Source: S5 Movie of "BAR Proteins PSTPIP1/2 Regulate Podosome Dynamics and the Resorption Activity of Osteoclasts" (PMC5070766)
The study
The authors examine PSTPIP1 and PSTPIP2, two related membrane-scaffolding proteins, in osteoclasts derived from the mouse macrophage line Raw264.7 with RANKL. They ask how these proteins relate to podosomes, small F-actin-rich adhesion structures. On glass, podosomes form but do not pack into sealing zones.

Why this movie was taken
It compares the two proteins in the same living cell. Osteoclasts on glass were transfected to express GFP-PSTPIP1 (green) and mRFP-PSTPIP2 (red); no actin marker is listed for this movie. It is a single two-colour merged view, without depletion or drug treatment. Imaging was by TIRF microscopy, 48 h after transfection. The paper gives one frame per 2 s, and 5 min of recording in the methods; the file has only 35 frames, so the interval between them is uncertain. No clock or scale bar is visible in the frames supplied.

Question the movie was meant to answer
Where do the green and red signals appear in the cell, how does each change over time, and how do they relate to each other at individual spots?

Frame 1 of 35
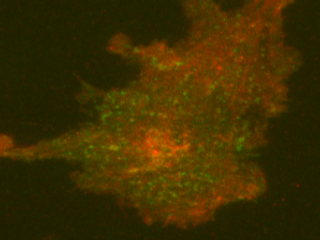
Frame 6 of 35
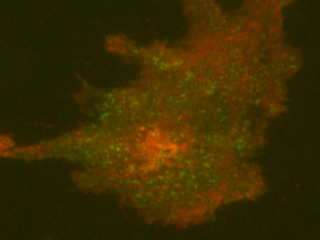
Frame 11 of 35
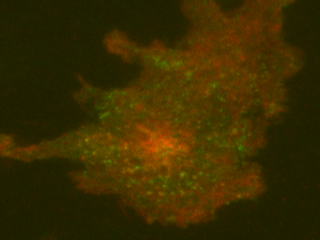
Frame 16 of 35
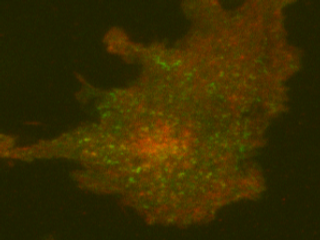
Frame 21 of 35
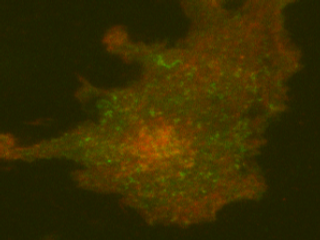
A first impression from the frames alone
A row of PSTPIP1 puncta becomes one continuous bent line while PSTPIP2 leaves. Seen: frames 1-5 show a row of PSTPIP1 puncta in a PSTPIP2-rich area. A zigzag is present by frames 12-16, and by frames 24-35 it is a smooth, bright, V-shaped line with little PSTPIP2 above its surroundings. The line follows the path of the earlier puncta and is the longest-lived fine structure in the cell, so it does not behave like a single podosome turning over. Known: PSTPIP1 can assemble into membrane-associated filaments, and both F-BAR domains can tubulate PI(4,5)P2 membrane. Inference: puncta may act as seeds that fuse or polymerise into a scaffold, and PSTPIP2 loss may be competition for, or maturation of, one membrane surface. Overexpression could drive this, and PSTPIP2 loss may precede line formation without causing it.

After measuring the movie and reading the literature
Scattered scaffold-protein spots merge into one bent strand
Once, in one living bone-resorbing cell, separate spots of the membrane-scaffold protein PSTPIP1 joined into a single V-shaped strand that lasted to the end of the movie, in a patch from which the related protein PSTPIP2 had already faded; what the strand is made of was not tested.

This is one event in one cell, it did not repeat in the only other PSTPIP1 movie, and the tests that would say what the strand is (actin marker, membrane dye, graded expression) cannot be run on this file.

PSTPIP1 and PSTPIP2 are related scaffolds that bend membrane. The source paper says PSTPIP2 sits on formed podosomes and PSTPIP1 replaces it as they come apart. The finding concerns something other than a single podosome: a line at the root of a small projection.

The line is real. Early on, separate green pieces lie along an arc, with two main foci parted by a dark gap until about frame 19. In 15 of 15 frames 21-35 they form one object of 21-28 pixels, while nothing elsewhere exceeds 18; the count stays at 13-15 of 15 across four thresholds. Blur helps the apparent joining at frames 10-11, but frames 1-5 and 12-35 are equally sharp, and drift, bleed-through and repeated frames are excluded. The strand then shortens and brightens with a modest rise in total green. I infer gathering of protein already there plus some recruitment. It is not uniquely long-lived.

The PSTPIP2 half is weaker. Red is raised on the early puncta (1.16 times flanks) and at flank level on the line later, never below random positions. Compared with single puncta elsewhere it is unremarkable, at the 11th-37th percentile. The red fall is regional, affects the membrane above as well, is largely over by frame 9 and precedes the gap closing by about ten frames; whole-cell red also falls. Red is slightly above flank again in frames 29-35. Expulsion of PSTPIP2 by the growing line is not seen.

What is the strand? Self-assembly of expressed PSTPIP1 is my first choice, at about 0.45: PSTPIP1 filaments are published in monocytes and COS cells, and the paper's S1 Fig shows tubules in HEK cells. PSTPIP1 marking an actin border is close behind, at about 0.35: in S4, 180 of 183 long-line detections lie at an actin slab or at cell edge and protrusions, and the other three are actin-positive; Fig 1A shows PSTPIP1 on actin rings. A plain fold (0.15) is less likely because the second membrane-binding protein does not clearly light up.

The paper's Fig 2 and text report only the switch at single podosomes, and Fig 1, Fig 6, S1 and S2 Figs show no such strand in osteoclasts. I judge it a single new example of a known behaviour.

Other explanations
1) PSTPIP1 decorating an actin structure (slab or cluster border, arc, retraction root), about 0.35. For: in S4 180 of 183 long-line detections lie on an actin slab border or at cell edge/protrusions, and the other 3 are actin-positive; Fig 1A shows endogenous PSTPIP1 tracing actin sealing-zone rings on bone-like discs; the S5 row starts at the lower margin of a red-rich patch (north 1.21-1.34, south 1.02-1.19, frames 1-4); shortening suggests contraction. Against: no actin channel in S5 to show it; the strand outlasts the red patch.
2) Neutral membrane fold, or a pre-existing line entering the TIRF field, about 0.15. For: no membrane dye; red 1.06-1.19 in frames 29-35. Against: red at flank level in frames 9-28 while green is about 2.2 times flank; focus stable after frame 12.
3) Chance alignment or blur, under 0.05. For: frames 10-11 are blurred; the object fragments in 1-2 of 15 late frames at strict thresholds. Against: 13-15 of 15 frames at every threshold.
4) PSTPIP1 displacing PSTPIP2 along the line, about 0.05, may overlap with the main explanation. For: green up, red down locally. Against: order, regional spread, bleaching, ordinary red level relative to other puncta.

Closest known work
Nearest: PMC2702820 (opened, passages): PSTPIP1 dimerises through its extended FCH domain and forms membrane-associated filaments in transfected COS cells and native human monocytes, dependent on microtubules. Same: protein and linear assembly. Left as new: one live record, in an osteoclast, of separate puncta joining into a strand, beside PSTPIP2; whether it is the same filament is untested.
PMC5070766 (opened): same proteins, switch at podosomes, static tubules in HEK cells; no strand in osteoclasts described.
PMC6802115 (opened, passages): GAS7 F-BAR sheets and live patches in phagocytosis, including RAW264.7 macrophages. Same: micrometre-scale F-BAR assembly in the parent cell line. Different: protein and structure.
PMC8273435 (opened, passages): PSTPIP2 review, notes F-BAR end-to-end filaments; no such event.
Not opened, search text only: PMC10132759, PMC9904764, PMC5062568.

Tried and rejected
Refocus, drift, repeated frames and cross-talk: none explains frames 20-35. Gap measure along a traced path: it showed no improvement in continuity (gap fraction 0.17 early, 0.2-0.3 late) because the path overran the shortening strand; replaced by components and kymograph. 'Longest-lived structure' rejected. Line-specific PSTPIP2 exclusion rejected twice: not below random placements and within the range of individual puncta; the pooled puncta values of 1.09-1.19 in a check had suggested a difference that the individual puncta do not bear out. Replication in S4 failed; red flanks near the slab there are affected by its steep gradient. Checks failed on a software attribute and were redone. No times in seconds: 35 frames do not match 2 s for 5 min.

